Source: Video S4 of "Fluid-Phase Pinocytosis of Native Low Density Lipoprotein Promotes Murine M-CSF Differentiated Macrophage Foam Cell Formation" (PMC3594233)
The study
The authors grow macrophages from mouse bone marrow for a week with the growth factor M-CSF, then use inhibitors, gene-modified mice and time-lapse imaging to ask how these cells take up low-density lipoprotein (LDL) and fluid, including by macropinocytosis (membrane ruffles closing into large fluid-filled vacuoles, macropinosomes).

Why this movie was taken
It is the M-CSF withdrawal half of a pair; the partner movie shows cells with M-CSF (50 ng/ml). Wild-type (C57BL/6) macrophages are in serum-free medium without M-CSF; the caption says they were incubated 30 min and then filmed. No LDL is mentioned for this movie. Single panel, phase contrast, 20X objective, 37°C; no fluorescent marker or stain. Methods give one image every 10 s for 30 min (180 images), but the file has about 202 distinct frames among 450, so exact timing per frame is unsure. No clock or scale bar is printed.

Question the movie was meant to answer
What do the cell surface and cytoplasmic vacuoles of these macrophages do over time when M-CSF is absent?

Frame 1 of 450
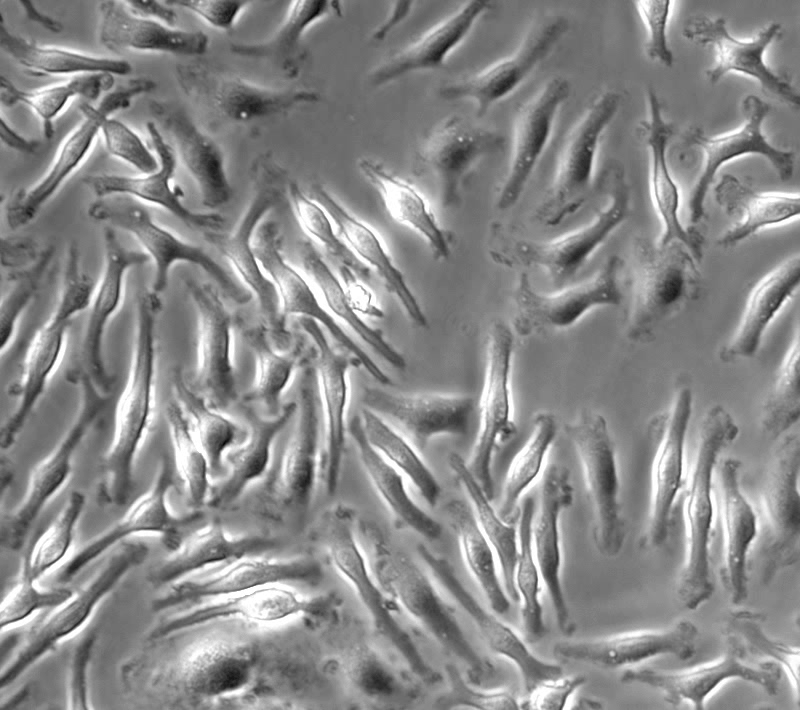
These are mouse bone-marrow macrophages, cells that continually sample their surroundings. M-CSF, the growth factor they were raised in, signals through its receptor tyrosine kinase CSF1R. In other work on macrophages, this activates PI3-kinase and Rac-family GTPases, which drive actin polymerisation under the membrane. The resulting ruffles can fold back, fuse and seal off gulps of medium as macropinosomes, which then move inward, shrink and merge with endosomes and lysosomes. Dissolved cargo such as LDL can enter with that fluid without needing a receptor. Here M-CSF has been removed, so the movie asks how much ruffling and vacuole formation persists without it.

After the stated 30 minutes of withdrawal, the cells remain attached and polarised. Most are long spindles, a few are branched, and a few, including a large one at the lower edge, are spread broadly. Dark, irregular fringes at many cell tips and along some margins are probably small ruffles or thin lamellae, so the cell edge does not look wholly quiet, although one frame cannot show whether it is moving. The cell bodies contain small granules but no obvious crowd of large, phase-lucent vacuoles, which suggests few big macropinosomes at this moment. Small ones could escape notice at 20X.

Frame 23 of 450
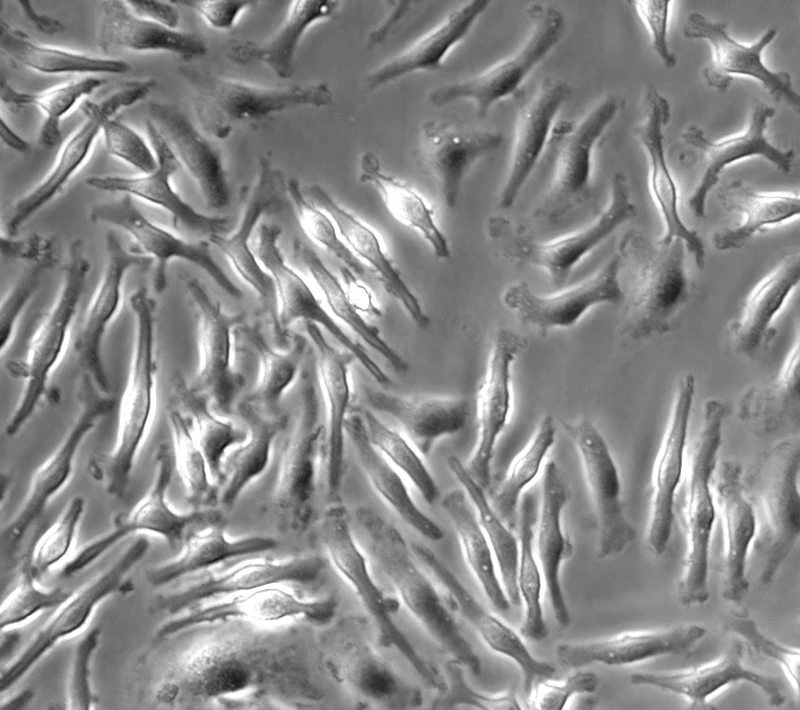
The macrophages are actively ruffling without added M-CSF, mainly at their tips and thin margins, so the dark fringes noted earlier are mobile membrane. Over about a minute and a half, tip folds appear, curl and change shape while the cell bodies barely move, so the actin remodelling is local and is not carrying the cells anywhere. One long spindle in the crowded region forms a small, almost ring-like fold at its lower tip that leaves no visible vesicle so far.

Some ruffles already seem to close. In the triangular cell in the open area, a phase-bright vesicle appears just inside the margin, moves inward and seems to merge with an older one beside the dark cell body within about 20 s. The same cell then raises a ruffle at one corner; a pale body shows beneath it and, as the folds spread out, sharpens into a second bright vesicle. That is the order expected for a macropinosome, although the membrane seal is below resolution.

In other work, human macrophages without M-CSF keep ruffling and form small macropinosomes through calcium-sensing receptors, PI3-kinase and Rac (PMC4823870); a similar basal drive is possible here. Large vacuoles do not build up.

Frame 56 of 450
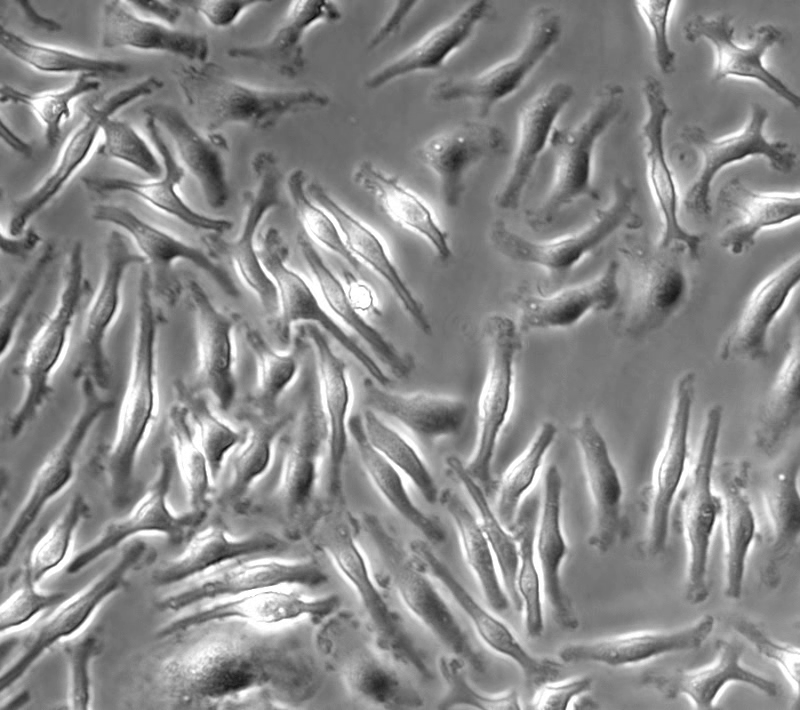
The macrophages keep ruffling, and their folds meet two fates: most collapse, while a few are followed by a small, lasting vesicle. The long spindle's curled lower-tip fold opens into a clearer loop, then crumples and largely disappears. On the neighbouring cell's leg, close to that spindle's upper tip, a round, ring-like ruffle forms, persists through a few images and breaks into fragments. Neither site leaves a visible vesicle.

In the open area, the triangular cell keeps both of its bright vesicles throughout these two minutes, which separates them from passing folds; the newer one holds its brightness and shifts slightly inward. Nearby, a broad cell works a dark fold against its spindle neighbour, and at the end of this stretch a grey, round body appears just inside that flank, so another cup may have just closed.

Actin activity also shifts between sites on one cell. The crescent-shaped cell turns its fringed left margin into a smoother process, while the neighbour below pulls in its ruffled left end. Rac-driven actin assembly is probably switching on in brief local patches, only some of which carry a cup to closure. That mechanism is a guess; this movie cannot test it.

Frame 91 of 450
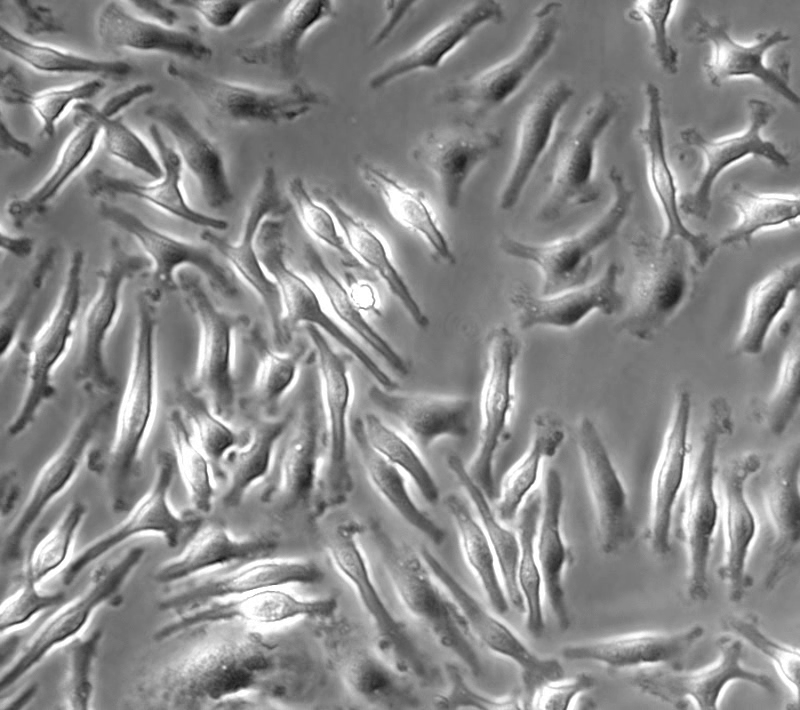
The macrophages now give a clear fold-to-vesicle sequence, with inward movement. In the crowded region, the Y-shaped cell above the long spindle curls a ruffle at the end of its downward leg. Within about 20 s a round, bright body stands inside the curl, and over the next minute or so it travels up the leg toward the cell body by about two of its own widths. This is what a newly closed macropinosome would do, though the seal itself is not resolved.

Other small vesicles last. The broad cell by the open area keeps the round body that appeared at its flank; it turns bright and is present throughout with little movement, its contrast weakening late. In a dark cell in the crowded region, a bright spot appears and holds its place while the folds beside it come and go, so it is also a vesicle rather than part of the ruffle.

Surface activity elsewhere still comes to nothing: the crescent-shaped cell narrows its left process and throws out a knob and then a ruffled margin along its underside, without a vesicle. Repeated bursts at one site probably reflect locally retained Rac activators or adhesions. The vesicles remain small and few, and large vacuoles do not accumulate.

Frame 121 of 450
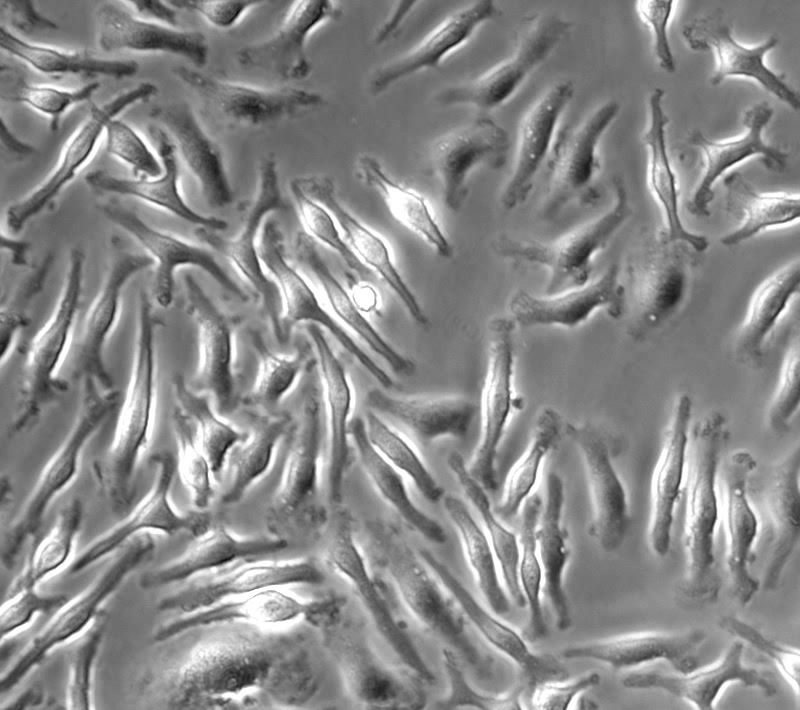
The macrophages are turning some of their small tip ruffles into broader, flatter lamellae, so protrusion without M-CSF is not limited to curls that rise and collapse. The triangular cell in the open area extends a curved lamella from one upper corner after first raising a small ruffle there. Spreading rather than curling probably means that new actin at these edges is held down by adhesions, though phase contrast cannot show this.

Small vesicles also form and last. In the widely spread cell at the edge of the open area, a ruffled patch at the lower margin comes to hold a pale centre, which sharpens into a bright spot and stays for the rest of the stretch while moving slightly inward. The spindle beside the open area gains two bright spots, one near each end of its body. In the Y-shaped cell, the vesicle that moved up the leg is joined by others in a short row, while a new dark fold curls at the leg's tip.

The order fits small macropinosomes, although existing endosomes could account for spots without a visible parent. Many folds beside the crowded spindles still vanish within a few images, and large lucent vacuoles do not accumulate.

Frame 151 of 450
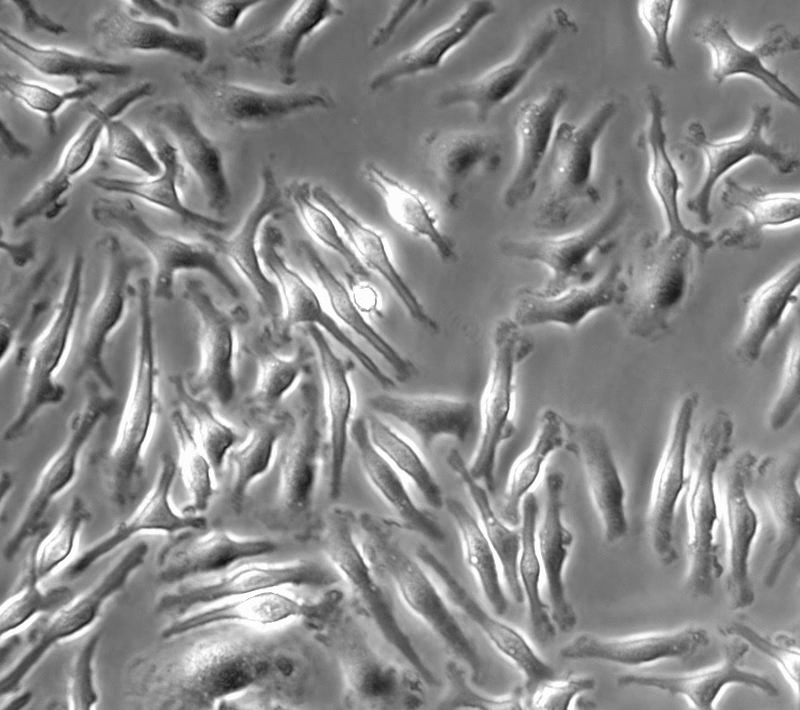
The macrophages are cycling through spreading and withdrawal, so the lamellae described last time are short-lived. The triangular cell keeps its curved lamella for most of this stretch, then pulls it back into a compact body with a few ruffled remnants. In the crowded region, a long spindle spreads a fringed fan from its lower tip and then partly loses it, while a neighbour's tip gathers into a dense, dark knob. Actin assembly is probably outpacing retraction only briefly at each site.

Vesicles, by contrast, persist. On the broad cell by the open area, a ring-like fold stands at the flank, fades, and leaves a bright vesicle just inside the same spot that lasts to the end of the stretch; this is the fold-to-vesicle order expected of a small macropinosome. In its spindle neighbour, faint specks near the upper flank give way to one bright vesicle that becomes more prominent over about a minute and then holds its place. Small vesicles may have fused there, although swelling or a change of depth would look similar.

A loop in the ruffle of the bright stacked cell leaves no visible vacuole. Large vacuoles remain inconspicuous.

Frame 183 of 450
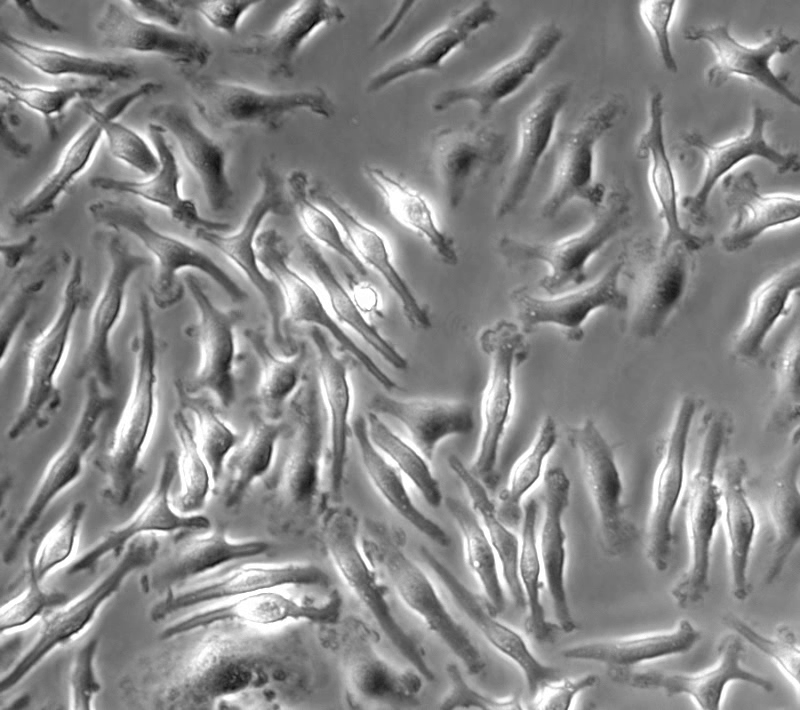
The macrophages still switch ruffles on and off tip by tip, and one cup-like structure now leaves small vesicles behind. In the crowded region, a bright, short cell raises a ring-like fold with a bright centre beside its lower tip. The fold broadens into a cluster of loops over about 40 s, and as the loops disappear two bright specks remain inside the end that covers the same place. No large vacuole forms, but the order suggests that part of the fold closed into small macropinosomes. The neighbouring branched cell, by comparison, flattens its curled arm tip and keeps no obvious vesicle, so collapse and closure happen side by side.

Activity is redistributed rather than fading: the spindle at the edge of the open area gathers its tip ruffles into a crown, and the stacked bright cell draws its fringe into a compact end. Basal Rac-driven actin assembly probably continues, with the later closure step, which in other work depends on PI3-kinase lipids (PMC4310286), completed only on a small scale. The small vesicle formed earlier in the spindle beside the open area is still in place.

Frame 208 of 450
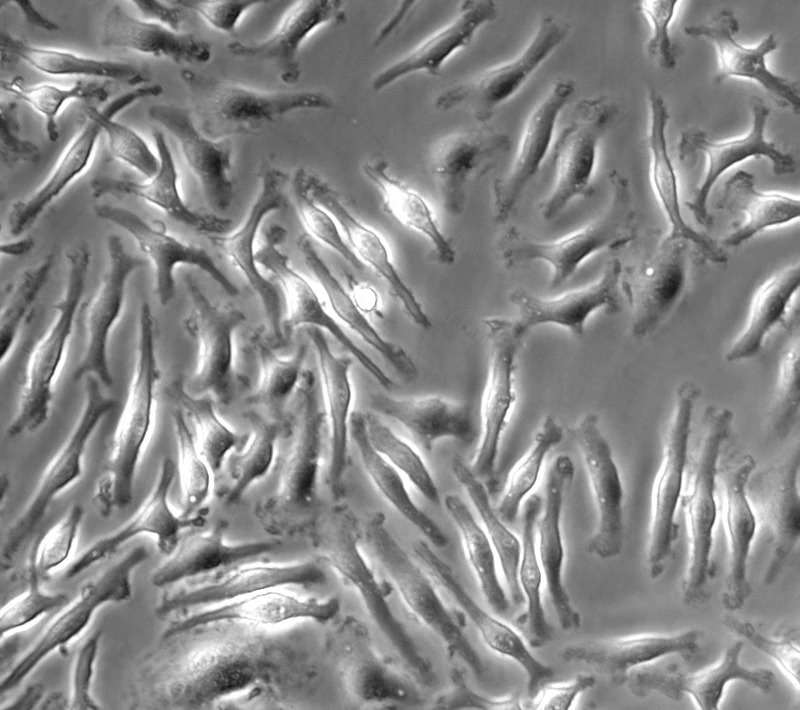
The macrophages show two ways in which ruffles may yield vesicles. In the crowded region, the specks left in the lower end of the short, bright cell draw together under fresh ruffling and, within about a minute, give way to one brighter vesicle that stays through the rest of the stretch. Fusion of small macropinosomes would do this.

In the widely spread cell by the open area, curved, concentric folds stand on the upper surface, tighten into a small cluster and then disappear as a spot appears at that place and turns very bright within about 10 to 20 s. This looks like a circular dorsal ruffle closing over a gulp of medium, although the seal is not resolved. Its vesicle is among the most conspicuous so far, yet still much smaller than the nucleus. A similar spot persists in a dark neighbour in the crowded region without a traceable parent.

Most folds still only recycle: the spindle's crown at the open area collapses, regrows as a fan and flattens again, while the branched cell switches on a ruffle beneath its body. Basal signalling therefore probably supports repeated small closures, and any fluid uptake by this route looks modest.

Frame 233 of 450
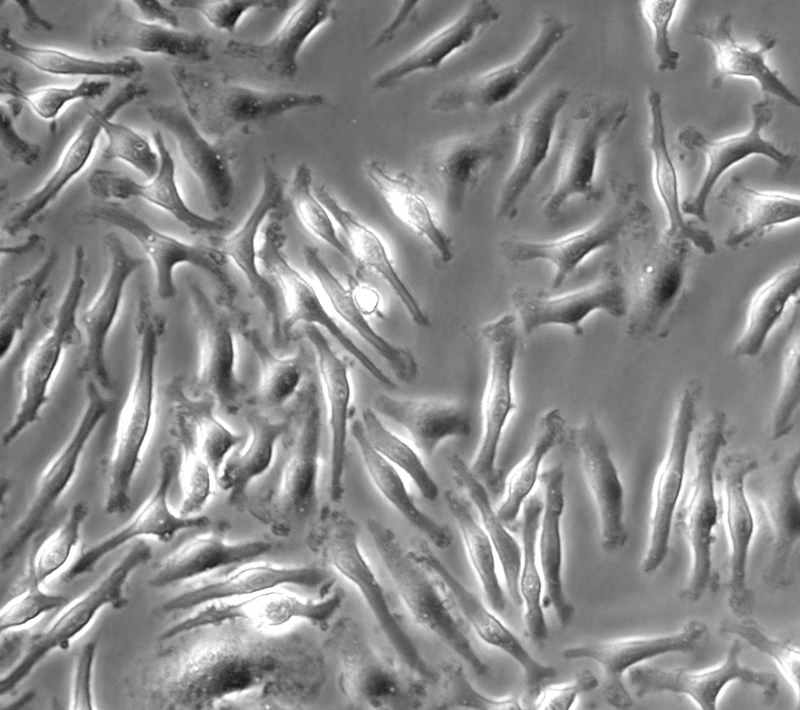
The macrophages' small vesicles now behave as macropinosomes might after sealing: they lose prominence rather than accumulate. The bright spot in the lower end of the short, bright cell stays put at first, dims over successive images and is no longer distinct. The spread cell's vesicle beside the open area becomes narrower, to roughly two thirds of its early width, while staying just as bright. Macropinosomes normally shrink as water and membrane leave them, and narrowing without dimming argues against a simple loss of focus. Neither vesicle moves far inward.

Ruffling has not declined. A long spindle simplifies the looped ruffle at its lower tip while raising folds near its upper end, which becomes a ruffled fan, so Rac-driven actin assembly has probably shifted between poles. Beside it, a dark cell's diffuse lower fringe gathers into a ring-like knot, then reopens as a folded fan, leaving no clear vacuole. The curved cell next to the short, bright one curls a dark, ring-like knob on its flank, and the triangular cell raises a similar knob that then shrinks to fine flecks. Elsewhere, a horizontal spindle near the lower edge grows a side process. Large vacuoles do not form.

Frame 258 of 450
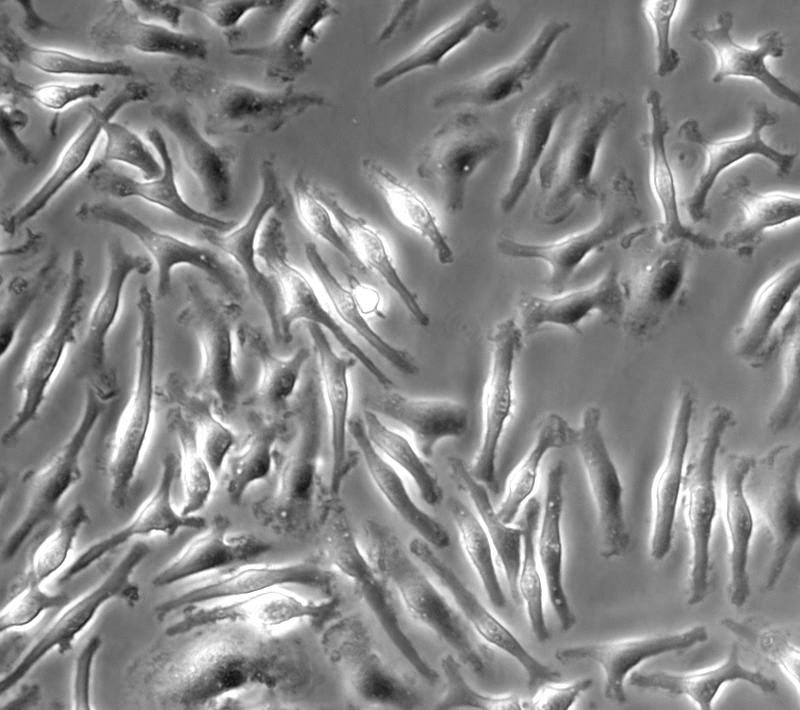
The macrophages now give three fold-to-vesicle sequences close together, so small cups probably seal repeatedly without M-CSF. In the open area, the dark knob on the triangular cell's flank has broken into bright flecks, and within about 10 s these become a single bright vesicle just inside the same flank. It persists while the cell spreads into a flatter, ruffle-edged skirt. In the curved cell beside the short, bright one, the ring-like knob opens into small loops with bright flecks; the loops clear and leave a bright vesicle, with a fainter one beside it. In the dark cell, the folded lower fan tightens around bright points and contracts, and a distinct bright spot stays just inside that margin through several images.

The same order at three sites makes chance less likely, though none shows the membrane sealing. Residual Rac and PI3-kinase signalling probably supports these brief bursts.

Ruffling still moves between sites. The long spindle's upper fan condenses into a knob and is lost, leaving a smooth, tapered tip, while the uppermost horizontal stacked cell raises a looped fold along its top. Large lucent vacuoles still do not accumulate.

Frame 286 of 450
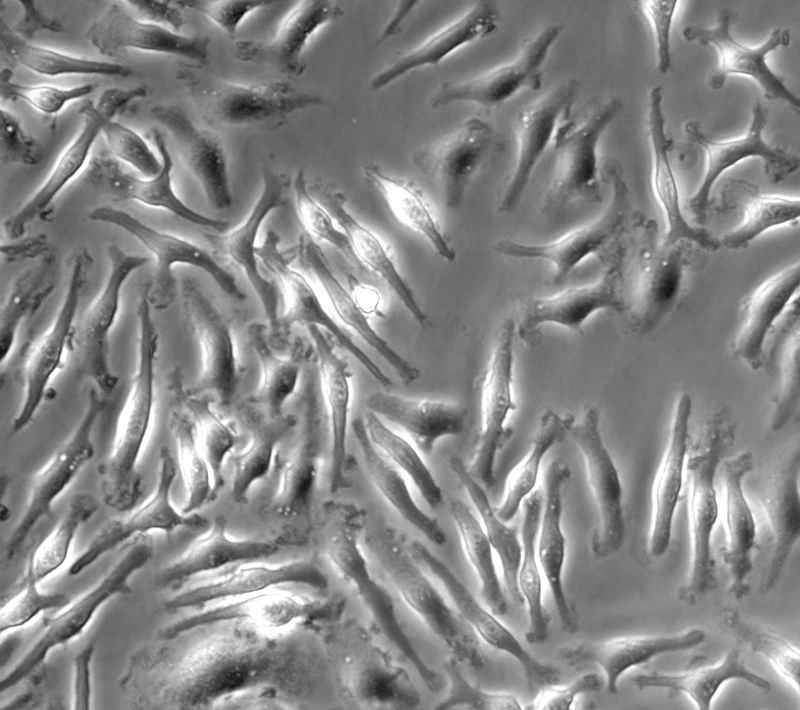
The macrophages' small vesicles keep turning over, fitting macropinosomes that form, shrink and are replaced. In the crowded region, the bright spot inside the dark cell's lower margin persists at first, then dims, leaving fine points. The triangular cell's spot also becomes faint as its skirt draws into a more compact shape.

New closures look likely at several sites. The upper neighbour of the long spindle folds its lower tip into a clear, open loop, coils it into a dark knob, and by the end the knob holds a round, pale centre, as a cup closing over medium would. On the far side of the long spindle, another cell raises dark folds along its flank and bright spots then appear in the adjacent body. In the spread cell by the open area, a pale, round body appears in the thin margin after ruffling there, then moves inward and brightens. I cannot see the membrane seal at any of them.

Ruffling remains strong. The long spindle, whose upper tip had gone quiet, opens a looped fan at its lower tip, supporting a shift of Rac-driven actin assembly between poles. Large lucent vacuoles are still inconspicuous.

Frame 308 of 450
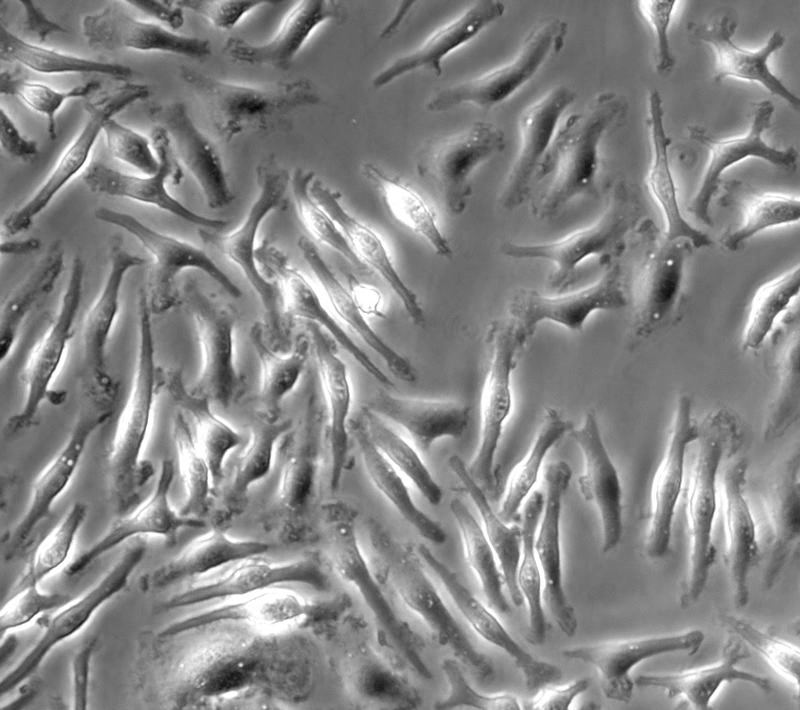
The macrophages keep making small vesicles, and one can be followed out of its parent fold. In the upper neighbour of the long spindle, the pale centre of the coiled knob becomes a clear, round vesicle with a dark rim and a smaller one beside it. It outlasts the knob, staying intact while new folds rise around it, and shifts slightly up the process toward the body. This is strong evidence for closure, although the sealing step is unresolved.

Elsewhere, bright beads in the spread cell by the open area are replaced by a single larger, brighter vesicle, probably by fusion. The broad cell gains a bright spot beside a dark ruffle on its flank, and its spindle neighbour gains one beneath its crown of folds. Two bright spots in the spindle on the far side of the long one persist with little movement.

Many ruffles still collapse: bright points at the dark cell's lower margin give way to a folded fringe, so they may have been folds or short-lived vesicles. The long spindle's looped fan shrinks to a remnant on one side, and the triangular cell becomes a crescent capped by ruffles. Withdrawal has not silenced the surface, yet large lucent vacuoles still do not accumulate.

